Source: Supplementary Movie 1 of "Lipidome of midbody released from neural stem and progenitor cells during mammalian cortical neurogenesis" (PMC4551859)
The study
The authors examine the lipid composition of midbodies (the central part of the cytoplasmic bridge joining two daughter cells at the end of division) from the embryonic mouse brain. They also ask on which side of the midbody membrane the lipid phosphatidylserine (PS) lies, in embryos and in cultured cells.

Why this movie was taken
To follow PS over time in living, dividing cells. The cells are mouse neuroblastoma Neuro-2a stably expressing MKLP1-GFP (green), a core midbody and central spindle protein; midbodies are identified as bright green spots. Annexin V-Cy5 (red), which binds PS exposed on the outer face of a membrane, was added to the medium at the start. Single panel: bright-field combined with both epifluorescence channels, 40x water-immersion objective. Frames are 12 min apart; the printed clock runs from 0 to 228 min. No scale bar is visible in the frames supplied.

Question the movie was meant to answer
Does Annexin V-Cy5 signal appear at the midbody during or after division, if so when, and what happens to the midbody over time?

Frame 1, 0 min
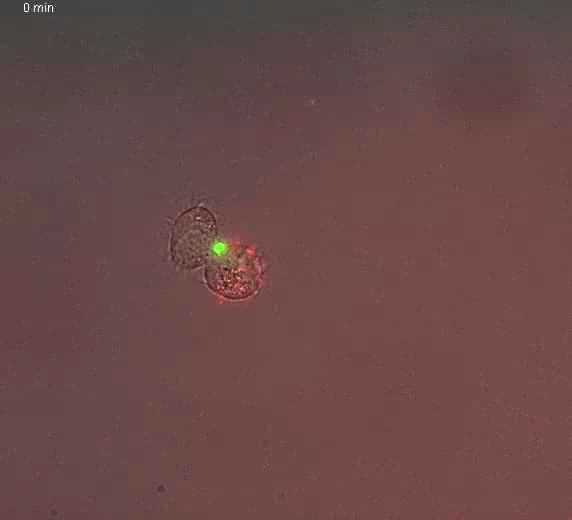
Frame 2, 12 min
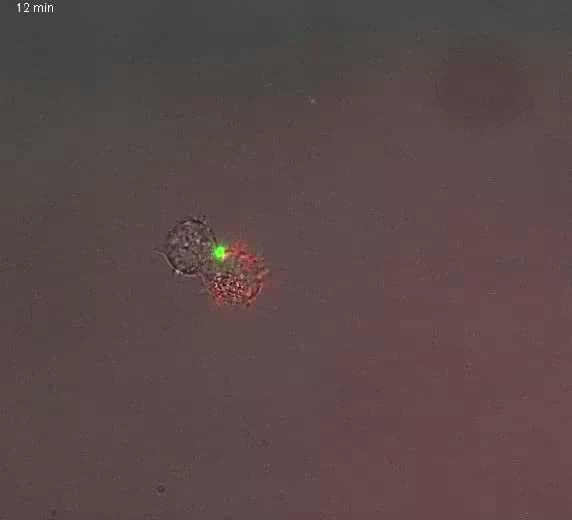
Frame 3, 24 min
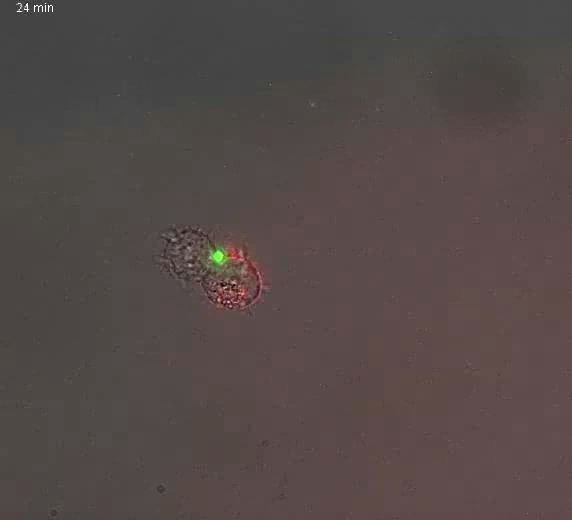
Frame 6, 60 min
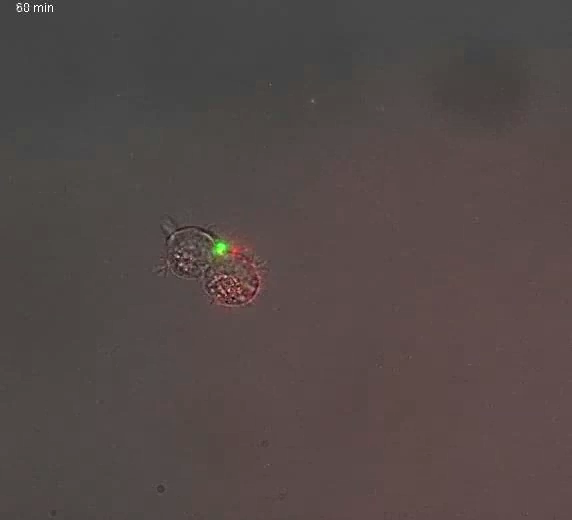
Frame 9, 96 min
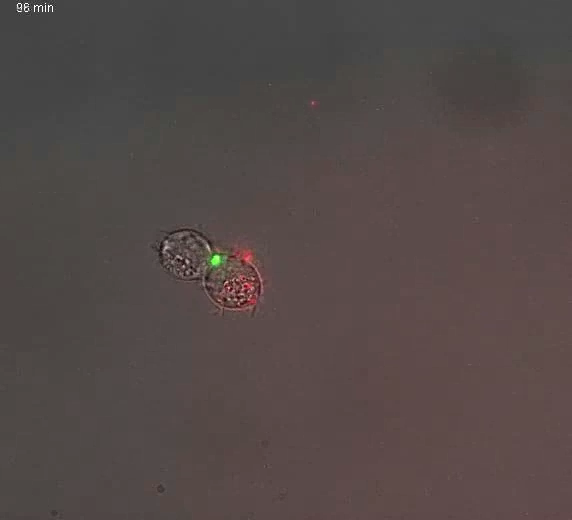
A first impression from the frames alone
The recurring Annexin V patch seems fixed to the dish, not carried by the daughter. Seen in frames: judged by eye, the patch keeps nearly the same field position through most of the movie while the daughters shift. Two discrete spots seem to reappear at the same places in frames 15, 16, 18 and 20. In frame 20 they lie outside the labelled daughter's outline. Inference: much of this label may be PS-rich membrane stuck to the substrate, such as a footprint, shed vesicles or old debris. This would replace the notes' fluctuating or mobile surface patch and explain part of the asymmetry between daughters. It would not explain the label on the daughter's outer margin or granules. Eye estimates only; some frames are diffuse.

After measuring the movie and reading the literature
One lipid-label spot stays put; the rest drifts
Beside one of two dividing-cell daughters, one small dot of dye marking an outer-surface lipid stayed at the same place in five of the last seven frames while the cell moved, but the brighter part of the patch drifted and finally vanished, so the patch as a whole is not shown to be stuck to the dish.

What could not be tested comes first: this is one cell pair in one compressed, merged-colour movie, with no z-stack, no membrane dye and no second movie. Contact with the dish cannot be seen.

Annexin V marks phosphatidylserine on the outside of membranes. One daughter carries most of it, with a patch at her upper margin beside the original midbody site. The first reader proposed that this patch is fixed to the dish. The field itself is stable to less than a pixel.

The claim holds for part of the patch. A minor spot, B, lies at x 247-248, y 248-251 in frames 14, 15, 16, 18 and 20: 5 of the last 7 frames. It scatters by 0.5 x 1.0 px in the field but 4.2 x 4.3 px relative to the daughter, who moves up to 12.7 px between these frames. In frame 17 it is not resolved and in frame 19 the cell covers the site. The recurrence (6 of 7 frames with frame 19 included) exceeds every one of 100 jittered controls (maximum 5), although the cell frame also reaches 5. Brightness detail at B in frame 20 matches frames 15, 16 and 18 (mean correlation 0.47; 0 of 428 control windows as high) and not frame 19. This is against my own first suspicion that frame 20 was a compression residue, though its red block does resemble frame 19 and ends at a codec edge.

The claim fails for the rest. Over frames 3-18 no site recurs more than chance (8 of 18; cell frame 8; null median 7). The brighter spot A is somewhat steadier in the field than on the cell, but drifts, changes its distance to B, and is gone in frame 20. Its coupling to the margin is weak too: the position test gives p = 0.03, step tests p = 0.08-0.28 without frame 9. Slopes cannot decide, because label inside the cell gives 0.28 against 0.30 for the patch. The main peak lies outside a tight outline in only 2 of 18 frames.

The best reading is a mixture: B is held at a fixed point, as a remnant or as the tip of a fibre still tied to the daughter (a spike points to it in frame 20), and A sits near the moving margin. About 60%, inferred.

The paper prints the patch in Figure 5A without comment. PS-positive substrate-bound footprints are known from apoptotic cells (PMC12528690), and attached vesicles from dividing melanoma cells (PMC10799373). What is left as new is one spot in one pair.

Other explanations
1. B is an anchored tip still tied to the daughter rather than a remnant: about half of the 60% above. For: in frame 20 a spike of the daughter points at B with a faint streak between. Against: no stalk visible in frames 15 and 16.
2. The whole patch is dish-fixed (the reader's strong form), about 10%. For: main peak steadier in field. Against: A drifts and vanishes; changing A-B vector. The cell could have picked up A in frame 19.
3. All of it is carried by the daughter's surface or by debris between the cells, about 20%. For: GFP-negative puncta on and around fixed cells. Against: B does not follow the cell.
4. Compression or chance, about 10%. For: 16-px blocks, x = 256 edge; midbody site vacated 15->16 kept some red (27). Against: luma at B matches frames 15, 16, 18 and not 19, so it is not a plain copy of the preceding frame; wide-region red of frame 20 matches frame 17 best (0.69) and frame 19 least (0.43); no patch block is copied unchanged; Fig. 5A agrees. An older reference frame used by the codec cannot be excluded.

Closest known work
Nearest: PMC12528690 (passages opened): apoptotic cells leave PS-exposing, substrate-bound footprints (about 2 um vesicles). Same: Annexin-positive material beside a rounded cell. Differs: apoptosis induced; basal plane proven by confocal.
PMC10799373 (passages opened): dividing melanoma cells leave attached 2-6 um vesicles. Same: division, remnant. Differs: no Annexin V/PS in the passages returned.
PMC11776279 (passages opened): review of such vesicles.
PMC12916279 (passage opened): review; neutrophil migrasomes expose PS.
PMC6639393 (passages opened): PS in midbody uptake.
PMC9926842 (opened): migrasomes; no Annexin V match.
Left as new: at most a PS-positive, field-fixed spot beside a live dividing Neuro-2a pair.

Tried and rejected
My first report dismissed frame 20 as a likely codec residue and reported only the block red correlation; the luma and recurrence tests went against that and I changed the verdict. Time projections in field and cell frames nearly equal (mean peak 34.2 against 32.2, correlation 0.40 against 0.30). Masked lower-label centroid (slope 0.78) and outline bottom (1.02) rejected as controls because they share the cell mask. Bright-field granule peak (0.38) too noisy. Red speck near (312,101) not usable as fiducial. A check returned nothing and was rerun as a check. Eight literature searches showed no report of this exact case in their titles and openings.

